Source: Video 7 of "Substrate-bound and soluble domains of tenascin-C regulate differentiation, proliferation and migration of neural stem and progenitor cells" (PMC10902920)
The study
The authors give fragments of the extracellular matrix protein tenascin-C, fused to a human antibody Fc part, to mouse neural stem/progenitor cells (from embryonic day 13 cortex, grown as neurospheres, then dissociated). Fragments are either coated on the dish or added soluble to the medium; differentiation, division and migration are examined.

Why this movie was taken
It is the example for the soluble CD fragment (alternatively spliced fibronectin type III domains C and D, 25 µg/ml) in the migration test. Cells sit on poly-L-ornithine in medium with EGF, FGF2 and heparin (proliferation conditions). Single panel, transmitted light, grey (looks like phase contrast; not stated). No fluorescent marker: green is a drawn overlay from manual tracking, labelling migrated distance. Filming began about 2 h after seeding, one picture every 6 min for 96 h; about half of the file's frames seem to be repeats, so the interval between distinct frames is unsure. No clock or scale bar is visible in the frames shown.

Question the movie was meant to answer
How do the cells move, and how far, over four days with the soluble CD fragment?

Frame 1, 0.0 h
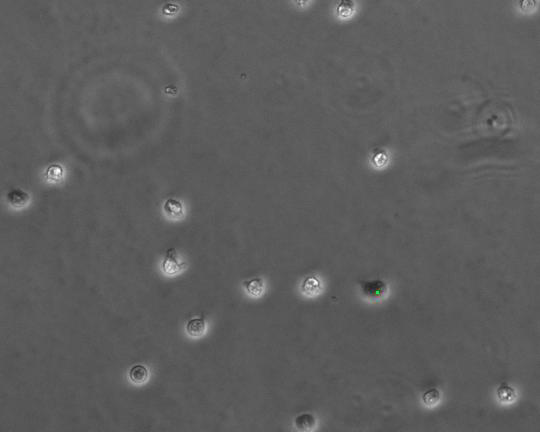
These are embryonic mouse cortical neural stem/progenitor cells, separated from their neurospheres and seeded about two hours ago as single cells. EGF and FGF2, with heparin supporting FGF signalling, favour survival and division over differentiation. Poly-L-ornithine, a polycation, holds the negatively charged cell surface by charge but offers no specific integrin ligand. To migrate, a cell must extend actin-driven protrusions, gain traction and pull its body and nucleus forward. In the developing brain, tenascin-C in the stem cell niche modulates such adhesion and growth factor responses. Here its CD domains are dissolved in the medium, so they could bind cell-surface receptors or matrix the cells secrete, without starting out as a coated track. The movie asks how far cells then travel.

At this point the cells have settled but barely spread: most are round and refractile, thus still tall, and they lie well apart, so early movement should owe little to cell contact. A few have short, blunt protrusions, probably first attempts to probe the substrate. Several bodies are darker, including the tracked cell; they may be flatter, at a different focal height or damaged, which one frame cannot settle. The tracking mark is only a starting point, so neither motility nor any CD effect can be judged yet.

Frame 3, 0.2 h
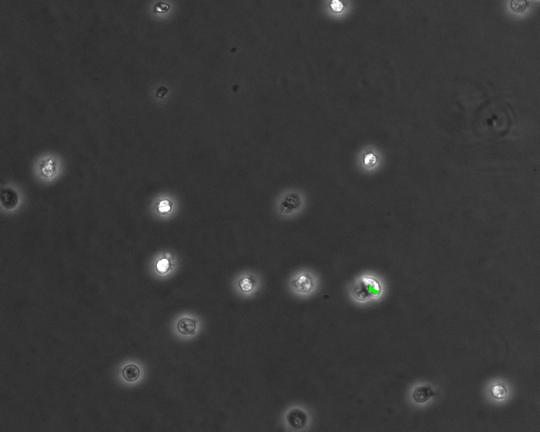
The cells are still attaching, and none has clearly begun to migrate. Almost all, together with small debris on the substrate, move sideways by about the same amount, so the field shifted and the cells kept their spacing. Most of the tracked cell's first short path therefore reflects that shift rather than traction.

The bodies remain round and refractile, with no flattened leading edge, as expected if charge-based attachment to poly-L-ornithine holds them before strong, actin-driven spreading develops. The blunt protrusions I noted earlier are mostly no longer visible; illumination and focus also changed, so some may have been optical, and retraction cannot be claimed. One cell now lies in previously empty space between its neighbours, probably having settled or drifted in from the medium. The tracked body now shows a bright and a dark part, which could be two touching cells or one uneven cell; division is not shown. No effect of soluble CD can be read yet.

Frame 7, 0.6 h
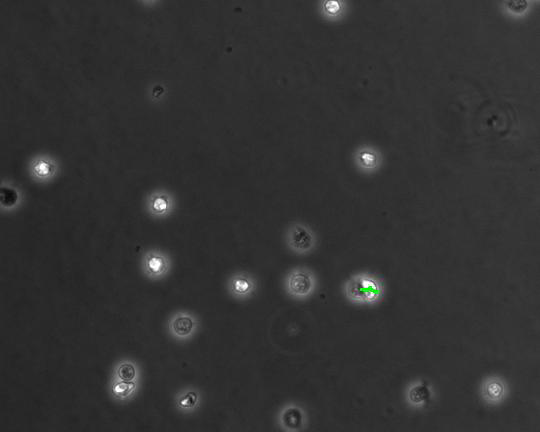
The population is still settling and attaching. One dark, round cell between the others moves by more than its own diameter within the first few minutes, then stops close to a neighbour. It does so without a visible leading protrusion, while nearby cells keep their spacing. Such a jump and stop is much faster than crawling; more likely a loosely held cell rolled or drifted in the medium until poly-L-ornithine caught it again.

Two further bodies appear where there was none. One arrives abruptly against a round cell, which keeps its size and place; this argues against division and for a cell landing from above. Contact alone does not show that they adhere. A faint, defocused ring is probably something still floating overhead.

The tracked pair of bright and dark parts stays together, and much of its added path again follows the field shift. Active migration, or an influence of soluble CD on it, is not yet evident.

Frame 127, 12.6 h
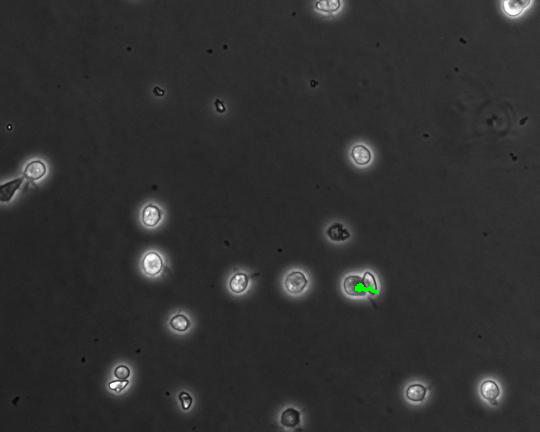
The cells are now alive with protrusive activity but hardly travel. Most stay round and near their starting places, while short, thin processes grow out and withdraw, so actin is probably pushing the membrane without adhesions firm enough to pull the body along. The cell left of the central round one points its process to one side, later to the opposite side, then back, showing no lasting polarity.

Two cells go further late in the interval. One shifts about half a diameter toward its neighbour; a dark cell changes from round to wedge-shaped, its tip reaching an adjacent cell. Darkness therefore does not by itself mean damage. In contrast, the dark, granular, ragged body moves in two steps without a visible process, so it is probably dying and passively displaced.

The tracked pair is now clearly two touching bodies, with the track ending on the rounder one, which has barely moved. No division is evident. Without a control, this low motility cannot be attributed to soluble CD.

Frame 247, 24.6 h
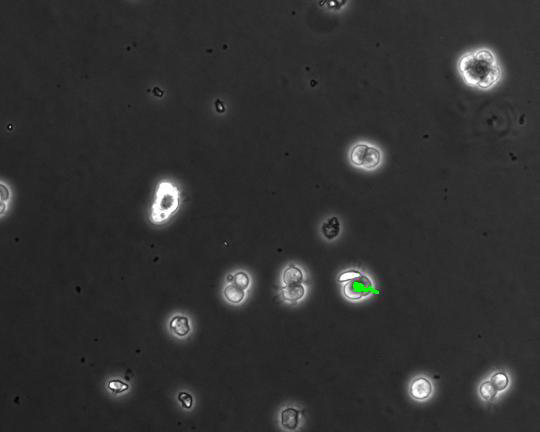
The progenitors have entered a wave of division, as expected under EGF and FGF2. Four isolated cells, including the two left of the tracked one, become touching pairs of similar-sized bodies between about 20 and 25 h. No neighbour approaches beforehand, and some swell first, so these are most likely daughters. The tracked cell itself probably divides as well: three bodies are briefly separate at 22.0 h, and by 22.8 h it is two-lobed with its bright partner still beside it. Daughters stay together instead of dispersing; one pair rotates in place.

The two cells in a column farther left meet at 14.6 h, by when three bodies are present, so the swollen lower one probably divided as they joined. They then round up into a tall, compact cluster, probably through cadherin adhesion outcompeting weak substrate grip. It later shifts more than its own width as a unit, as another cluster does near the upper edge.

Cells also die. The small round cell at lower left, which had a second body land against it, turns from bright to dark between 16.6 and 17.0 h and fades within about an hour, as expected when a cell's membrane fails. The tracked cells stay put while the bright partner slides around them. Soluble CD evidently permits division here; whether it alters motility needs a control.

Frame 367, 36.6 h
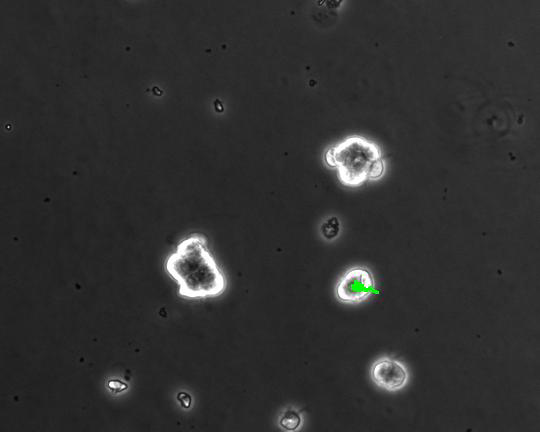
The progenitors are building neurosphere-like aggregates, now mainly by merging. A group entering from the left joins the left cluster by 27.8 h; the upper cluster then travels more than its own width to the isolated pair, joining it by 31.0 h. The two groups left of the tracked one unite by 29.4 h, then fuse with the left cluster by 31.8 h. By 33.4 h that aggregate reaches the lone cell below, which is probably incorporated. In other cultures, neurospheres likewise move, adhere and fuse, so they need not be clonal (PMC3367915).

Groups move in different directions while debris on the substrate mostly stays put, so neither field shift nor uniform flow explains this. Fine processes extend from some groups, probably providing traction, although rolling cannot be excluded. After contact, cells compact, as expected if calcium-dependent, probably cadherin-based adhesion exceeds grip on poly-L-ornithine.

Division continues: the lone cell at lower right becomes a pair by 25.4 h. The tracked group, now at least three cells, barely moves while its bright member circles the others, so its short track underrepresents the clusters' motility.

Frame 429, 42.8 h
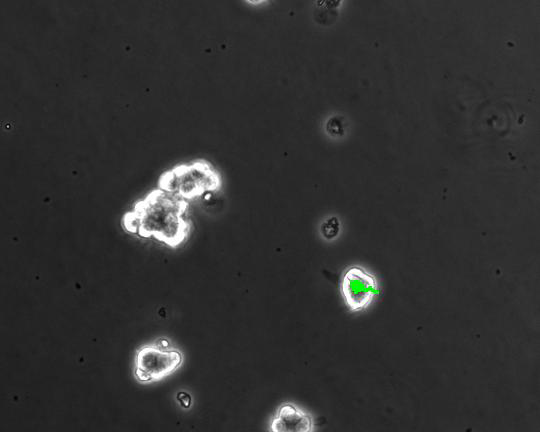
The progenitor aggregates are now roaming widely, merging and sweeping up what they meet. The large left cluster moves more than its own width upward by 38 h, then reverses course and comes down and to the right before turning left again. By 42.8 h two big clusters touch, their outlines still distinct, so compaction has not followed yet. The lower right group travels to the cell near the bottom edge and joins it, and a newly entering cluster takes up the bright lone cell at lower left. Most debris stays still, again arguing against flow, but some small bodies vanish along the clusters' paths, probably picked up.

Clusters also lose cells to death. At the trailing edge of the upper one, a round cell that is still bright and attached at 39.6 h is dark, with one bright condensed spot, at 39.8 h and is then left behind, round and still. A second dark body stays attached and travels with its cluster.

The tracked group sends out short processes on changing sides but gains almost no distance, probably because its traction never becomes polarised. At 39.4 h it briefly opens into a row of at least three cells and closes again, so its cells rearrange without travelling. Its track misses the collective movement.

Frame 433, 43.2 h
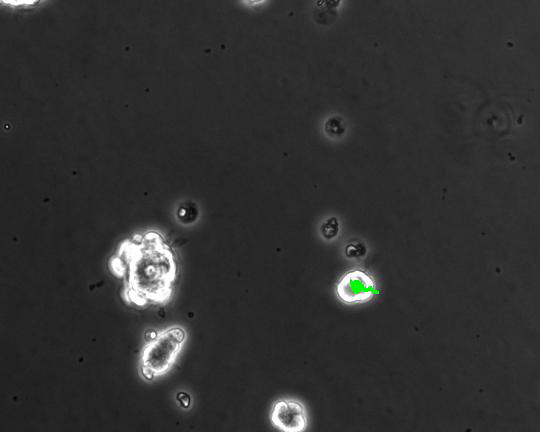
The two large progenitor aggregates are now fusing while still on the move. Within minutes the separate outlines seen at 42.8 h give way to one compact mass, probably partly stacked, which then broadens with several cells bulging from its edge. The mass also shifts by about its own width toward the lower left group, while debris barely moves. Strong cell-cell adhesion probably pulls the groups together faster than the cells can rearrange into a smooth sphere. Such a jump may include rolling as well as traction.

The dark body that had travelled with the upper cluster comes loose: it is carried more than its own diameter along with the mass by 43.0 h, then lags behind and rests beside it. Its attachment was weak, and it is probably dying. Another dark cell appears abruptly above the tracked group, more likely drifting in than dividing off.

The lower left group elongates and turns, whereas the bottom group rounds up. The tracked group loses the thin, dark extension beside it, probably a withdrawn process, and rounds without travelling.

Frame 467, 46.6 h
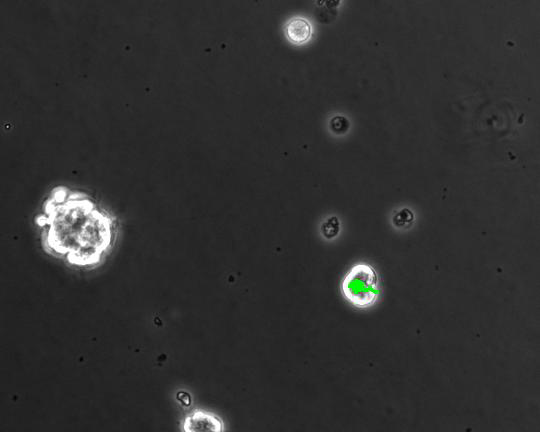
The progenitor aggregates complete another merger. The large mass first heads up toward the dark body, stretching out by 43.8 h. It then reverses and rounds up, and by 45.5 h has absorbed the lower left group, whose outline disappears into one broad mass with cells bulging from its edge. By 46.0 h most of these cells are drawn in and the mass covers scarcely more ground than before the merger, so cells have probably stacked into depth as cadherin adhesion minimises the free surface. It then travels about its own width up and to the left. These reversals show no lasting direction; traction and rolling both remain possible.

From about 44 h the loose dark body runs almost straight up and to the right and leaves the field by 45.5 h, while the mass moves the opposite way and attached debris stays put. Medium movement probably carries unattached cells here, but it cannot by itself account for the aggregate's course. The cluster leaves a small dark fragment behind. A smooth, round cell moves in from the upper edge; whether it is premitotic or swollen is unclear. The tracked group alternates between elongated and round without travelling, so its cells rearrange rather than migrate.

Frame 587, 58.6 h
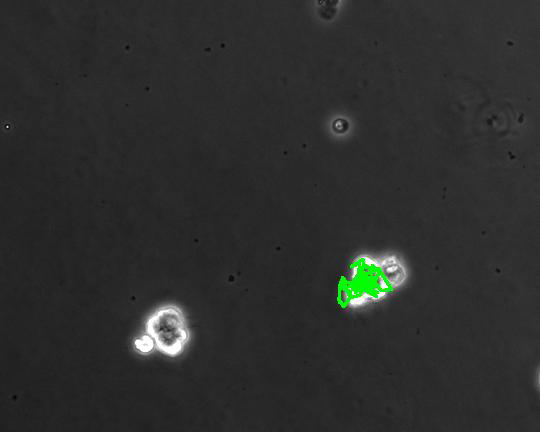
The tracked progenitor group has become mobile, but it wanders without a lasting direction. It elongates and rounds up in place until 52.6 h. Its track then makes loops up to about one group width, with little net displacement. At 53.4 h its cells stretch out and touch the ragged dark body that had lain there since the first hours; at 53.6 h that body is gone as the group covers the spot, so the group has very probably taken it up. The other dark body is different: it drifts to the right and leaves the field by 47.6 h, evidently loose. At 58.4 h a paler, round cell appears against the group's side, either newly rounded up there or newly joined.

Division continues: the smooth cell at the upper edge has a cleft between two equal halves at 48.6 h, so it was premitotic rather than swollen. The pair is gone by about 50 h, most likely carried off or detached.

The large aggregate moves up, turns back and leaves to the left by 53.2 h, while another enters and leaves at the right. The bottom group rounds up and climbs, gains a small satellite and clears debris from its path. Attached debris stays put and the aggregates take different courses, so no common flow explains them. CD's contribution still needs a control.

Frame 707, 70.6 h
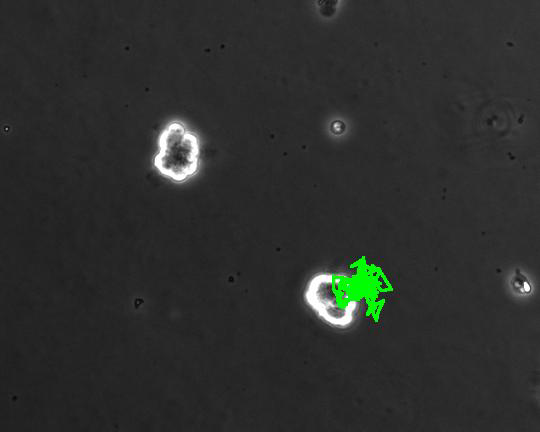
The progenitor aggregates now alternate between rearranging in place and fast excursions. The former bottom group first loses its satellite cell to death: the cell is bright and attached at 58.8 h, dark with bright spots at 59.0 h and free by 59.4 h. This remnant passes beneath its group and drifts right across the field, below the tracked group, reaching the right edge by about 64 h, where it merely turns. It was shed by the other aggregate, not by the tracked group, and its smooth passage suggests slow medium movement carrying a loose body.

The former bottom group elongates and rounds up with little travel until about 62.6 h. Between 64.6 and 68.6 h it runs several widths up and then to the right, before doubling back, while attached debris and the lone round remnant stay put. It leaves a small dark body where it sat at 64.6 h, probably dead material, while a speck on its path disappears, probably picked up.

The tracked group draws in its pale bulging cell by 58.8 h. Pale round cells bulge again at 61.0 and 64.2 h and are taken back, so members repeatedly round up at its edge. The group extends thin processes from its lower side at 64.6 to 66.6 h, yet moves up, then down to the left beyond most of its old track, so protrusion does not set lasting polarity.

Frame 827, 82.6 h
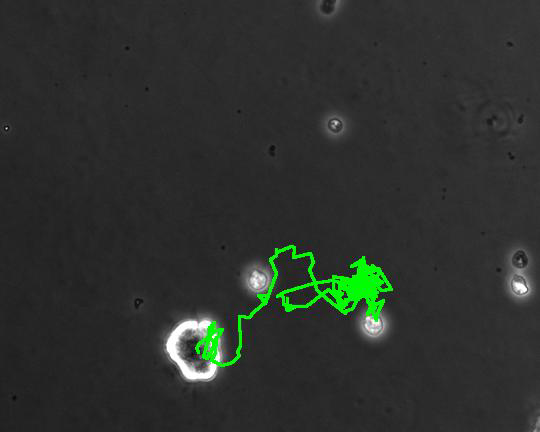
The tracked progenitor group now spreads strongly for the first time, loses cells, then makes its longest excursion. After a quick loop to the left and back by 72.6 h, it pushes out cells, and by 76.6 h several lie flattened and elongated, with thin, fan-like tips pointing in opposing directions. These cells have evidently gained firmer substrate contact, perhaps through matrix they secreted. Opposing traction would explain why the group stays in place. One round, bright cell is squeezed out at 76.8 h and is dark with a bright spot by 77.0 h, so it most likely died.

The group then draws out into a strand and leaves its best attached cells behind. A spindle-shaped cell at the lower end is separate by 78.0 h and round by 78.4 h; two elongated cells at the upper end stay linked until 78.8 h, are free at 79.0 h and round up too. Their grip evidently exceeded their bond to the retreating group. A further elongated cell trails behind the group at 79.8 to 80.6 h and is drawn in by about 81 h. The rounded group, having turned down and left, ends nearly three widths from its start and shuttles back and forth.

The released cells survive as single, motile cells; one is spindle-shaped again at 80.2 h. The upper aggregate also extends a branched process at 74.6 h, so spreading is not unique to the tracked group. Whether CD promotes it needs a control.

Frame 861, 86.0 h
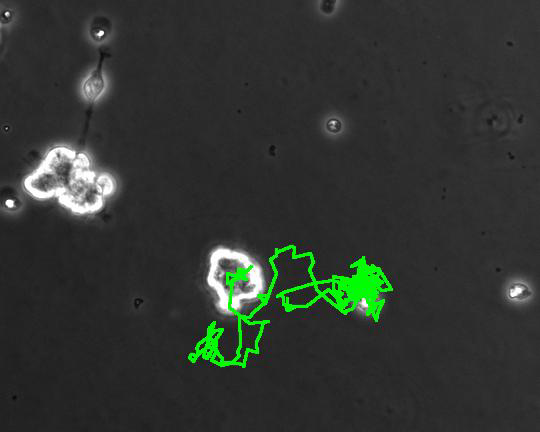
The progenitor aggregates still rearrange and roam, and again a cell slides out of its group with firm substrate grip. An aggregate that enters in the upper part of the field by 83.2 h first bulges at its edge, then moves downward. From 85.0 h processes with branched tips extend from its trailing side, and a cell body emerges along them. At 86.0 h this is a bipolar, spindle-shaped cell, still linked to the group by a thin process. Its far tip stays nearly fixed while the group moves off about its own width and becomes lobed, so the tip was probably anchored and the retreating group helped draw the cell out. Its shape resembles a radial glia-like or migrating neural cell, but differentiation cannot be read without markers. The aggregate also sheds round cells, and at least two turn from bright to dark with a bright spot within minutes, so they are most likely dying.

The tracked group lingers until 83.7 h, bulges at its edge, then curves right and upward, partly reversing its earlier descent. One of the single cells it had released lies beside it at 84.2 h and is gone at 84.4 h, so it has probably rejoined. The other keeps shifting abruptly by more than its own diameter and ends beneath the old track, so it is only loosely held.

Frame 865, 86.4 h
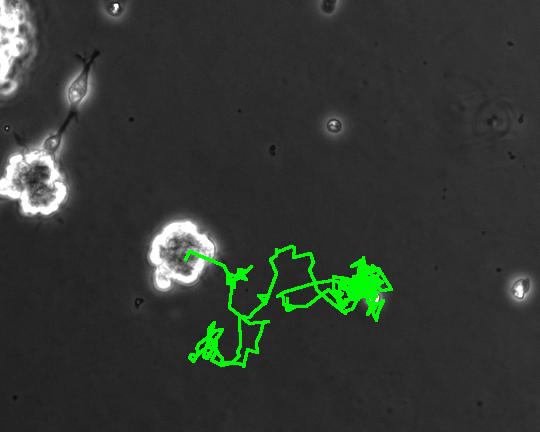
The spindle-shaped progenitor keeps its anchored tip while its cell body shuttles along its length. By 86.2 h the body slides toward the aggregate and the process behind it lengthens; by 86.3 h it is back near the tip, although the aggregate has moved farther away. Passive stretching alone cannot explain that return, so internal contractility, probably actomyosin acting on the body and nucleus, contributes. Elsewhere, neural progenitors and young neurons move their nuclei along processes in a similar way. A second, smaller cell now emerges between them, forming a short chain that is probably drawn out by the anchored cell and the retreating aggregate together.

That aggregate bulges with round cells, then becomes two-lobed. A much larger aggregate enters from the upper left by 86.3 h, probably the product of earlier mergers outside the field.

The tracked group elongates and bulges, then moves about its own width up and left and rounds again, with one cell protruding. Most debris and the lone round cell stay put, excluding field shift.

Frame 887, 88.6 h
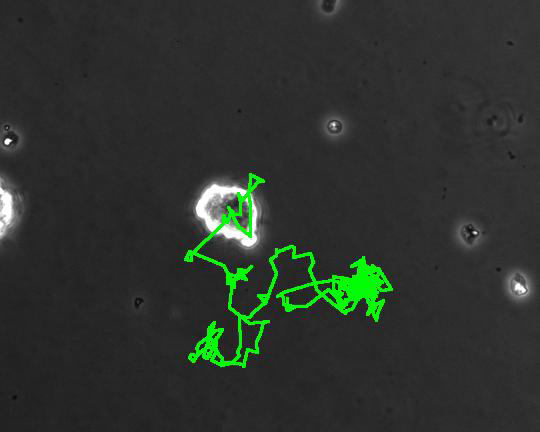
The spindle-shaped progenitor loses its anchorage, and its chain collapses within about twenty minutes. At 86.6 h its far tip has let go: the cell body has rounded and been pulled after the retreating aggregate, trailing only a faint process. By 86.8 h the chain is gone and rounded cells bulge from the aggregate where it had joined; by 87.1 h the outline is compact. Actomyosin contraction and strong cell-cell adhesion most likely drew the cells back in. The larger aggregate leaves the field meanwhile without touching them. The extended shape was thus reversible here and gives no evidence of stable differentiation.

The remaining aggregate moves right, bulges with round cells, then reverses and is leaving to the left at 88.6 h. The tracked group climbs up and right until 87.9 h, extending a fine process toward a debris speck at 87.5 h; the speck then disappears, probably picked up. It doubles back by 88.6 h, again without lasting polarity.

The single bright cell that had settled beneath the old track appears to die: a dark shadow shows there at 87.4 h, and by 87.8 h a dark body with bright spots has come out and drifts rightward, loose and passively carried. The lone round remnant stays put.

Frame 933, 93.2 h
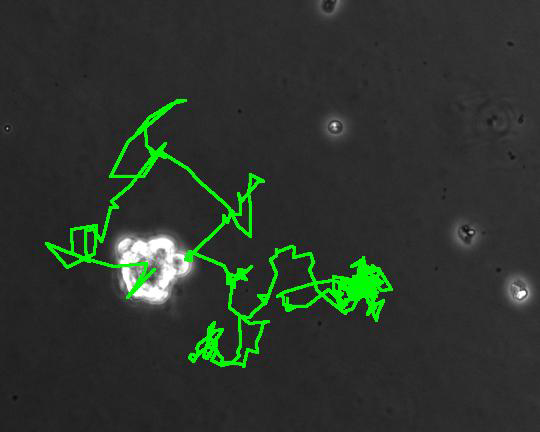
The tracked progenitor group is now in one of its most mobile phases, but it still does not hold a direction. It runs up and left by 89.4 h, turns up and right by 90.1 h, then sweeps back down and left. After small loops on the spot around 91.7 h, it reaches its leftmost point near 92.4 h and doubles back right. It covers many group widths yet ends less than two from where it began.

No long process precedes these turns. Instead, the outline alternates between compact and knobbly with rounded cells, most clearly at 90.9 and 93.2 h, so adhesion and contractility probably keep reshaping the group. Rolling, or short protrusions hidden beneath it, could drive the travel. The lone round cell and most debris stay put, so flow is unlikely.

A dark speck disappears as the group reaches it, probably picked up. The other aggregate leaves at the left and may have carried off the dark body beside it. CD's contribution remains undetermined without a control.

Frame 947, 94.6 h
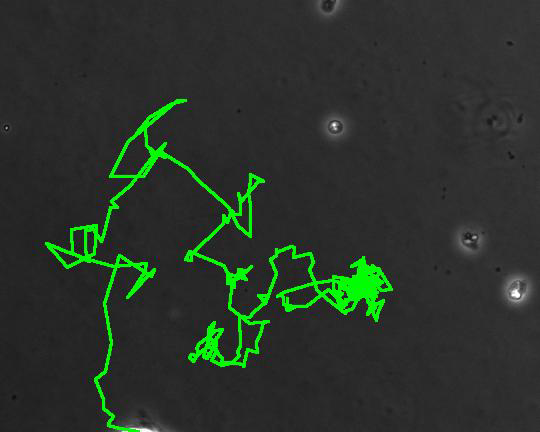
The tracked progenitor group makes one of its straightest runs and leaves the field. It first shifts slightly up and left, with two round cells bulging from its upper edge at 93.4 h. It then turns down, covering more than its own width in the first twelve minutes and about two widths by 94.0 h. At 93.7 h it is two-lobed, so its cells rearrange while it travels, probably held together by strong cell-cell adhesion. No long leading process is visible; hidden short protrusions could drive the run, but its sudden start fits rolling at least as well.

The apparent slowing afterwards is unreliable, because only the group's rim remains in view and the track follows it along the edge. The lone round remnant stays put and the loose dark bodies shift only slightly. That argues against strong flow, but a tall, weakly held aggregate could respond more than they do, and no second aggregate is present for comparison.

The long late track thus reports collective movement, not single-cell migration.

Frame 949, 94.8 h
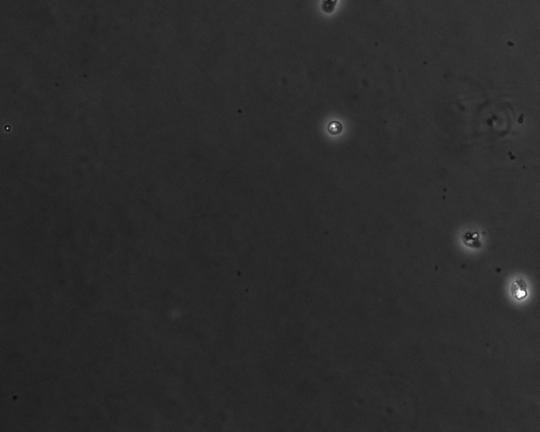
The tracked progenitor group has now left the field completely: the rim still visible at the lower edge at 94.6 h is gone. The tracking overlay ends with it, so the measured distance is cut off by the field boundary and does not show that migration stopped.

With the track removed, the ground of the last run lies bare, without stranded cells or visible processes. On this run the progenitors therefore travelled as a unit, as expected if cell-cell adhesion exceeds grip on poly-L-ornithine, although the same group left cells behind when it had spread around 78 h. Any matrix they deposited would be invisible here. The emptiness reflects merging and departure of aggregates, with some cell loss, and need not mean that most of the population died.

What remains are probably the remnants of cells shed or released earlier: the lone round body and debris stay put, while the dark, granular bodies shift or turn only slightly, consistent with loosely held, dying or dead cells. No migrating progenitor remains in view, and the effect of soluble CD still needs a control.

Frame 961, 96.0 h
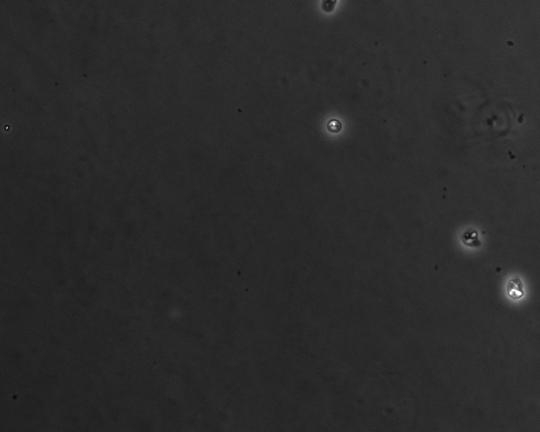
Nothing left in view migrates during the final hour, and no aggregate returns. The lone round body has no process and barely shifts. It is what remains of the cell the upper cluster left behind near 39.8 h, which turned dark within minutes, then shrank and has lain almost motionless for more than two days, so it is most likely dead rather than quiescent. The granular body nearest the right edge is the remnant another aggregate shed at about 59 h; it moves about a quarter of its width and its internal pattern changes. Its neighbour, probably the single cell that turned dark near 87.4 h, hardly moves. Both fit dead or dying cells rocking in place, although without a viability marker weak residual activity cannot be excluded.

A tiny dark speck changes place between frames and then vanishes with no aggregate near it. Some specks I earlier described as picked up may therefore simply have drifted away.

Over four days, then, these cells moved little singly but divided, merged and roamed as cohesive groups without lasting direction, shedding dying cells as they went. Whether soluble CD shaped this, through receptors or secreted matrix, requires the control and many more tracks.

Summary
Embryonic cortical progenitors grip poly-L-ornithine mainly by charge, whereas their mutual adhesion, probably cadherin-based, is strong. At 0 h they are round, separate cells. Over the first 12.6 h they extend and withdraw short processes but hardly travel. Between about 20 and 25 h several become touching pairs, most likely daughters, as expected under EGF and FGF2; the tracked cell probably divides near 22 h. From about 25 to 46 h groups meet, fuse and compact into neurosphere-like aggregates, some of which roam and reverse.

The tracked pair, later a group, stays near its start until 52.6 h, loops locally to 58.6 h, then makes longer excursions. Its cells spread transiently at 76.6 h, and by 79 h it leaves several behind, which round up. In another aggregate a spindle-shaped cell appears by 86.0 h, and its chain collapses by 86.8 h. After a mobile phase with repeated reversals, the tracked group leaves the field between 94.6 and 94.8 h. At 96.0 h only a lone round remnant, loose granular bodies and debris remain, most of them traceable to cells that turned dark and died. Traction and rolling were never separated.

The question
The movie answers partly. How they move: single cells probe but barely travel, while cohesive groups move in bursts with frequent reversals and no lasting direction (12.6, 36.6, 58.6 and 88.6 h). The tracked group's mean step per twelve minutes grows from about 3% of its width in the first 12 h, close to measurement noise, to about 45% between 88.6 and 93.2 h. How far: at 58.6 h it lies within half a group width of its start; at 82.6 h it is nearly three widths away and at 88.6 h about two. Its path from 52.6 to 93.2 h is more than ten times longer than its net displacement. It then leaves the field, so the final distance is truncated.

The track follows a pair that becomes a group, not one migrating cell; it includes early field shift, and no scale is visible. The study's example movies without a fragment, one with PBS and one on uncoated poly-L-ornithine, show the same course: little single-cell travel at first, then aggregates that wander and shed dark bodies. In the PBS movie the tracked pair already roams from about 28 h and merges into a much larger aggregate. Collective roaming therefore does not require soluble CD. With one track per condition, a difference in amount cannot be judged.

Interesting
1. Travel increases once cells form groups. Groups may combine traction, or lose grip and roll. The association is fairly clear here, but time, size and deposited matrix change together, and a small PBS pair also roamed, so size alone does not decide it. In other work neurospheres also move and fuse on their own, and their cells' adhesion needs calcium (PMC3367915). Test: seed preformed aggregates of defined size, label nuclei to detect rolling, and inhibit actomyosin or block cadherins.

2. Strong spreading is transient. Flattened cells at 76.6 h, those left behind by 79 h and the spindle cell around 86 h suggest temporary anchorage, perhaps to secreted matrix, rather than stable differentiation. Cells first keep their hold as the group retreats, then round up or are drawn back in. Confidence is good for the reversal, low for its cause. Test: live actin and lineage reporters, matrix staining, and integrin blocking, with and without CD.

3. Aggregates shed dying cells: several turn from bright to dark with a bright spot within minutes and then detach or drift off. They may also collect debris. The tracked group touched a ragged body at 53.4 h and it was gone at 53.6 h, which makes uptake probable there; for small specks it is uncertain, because one vanished with no group nearby. Test: a live death marker, labelled dead cells and confocal imaging.

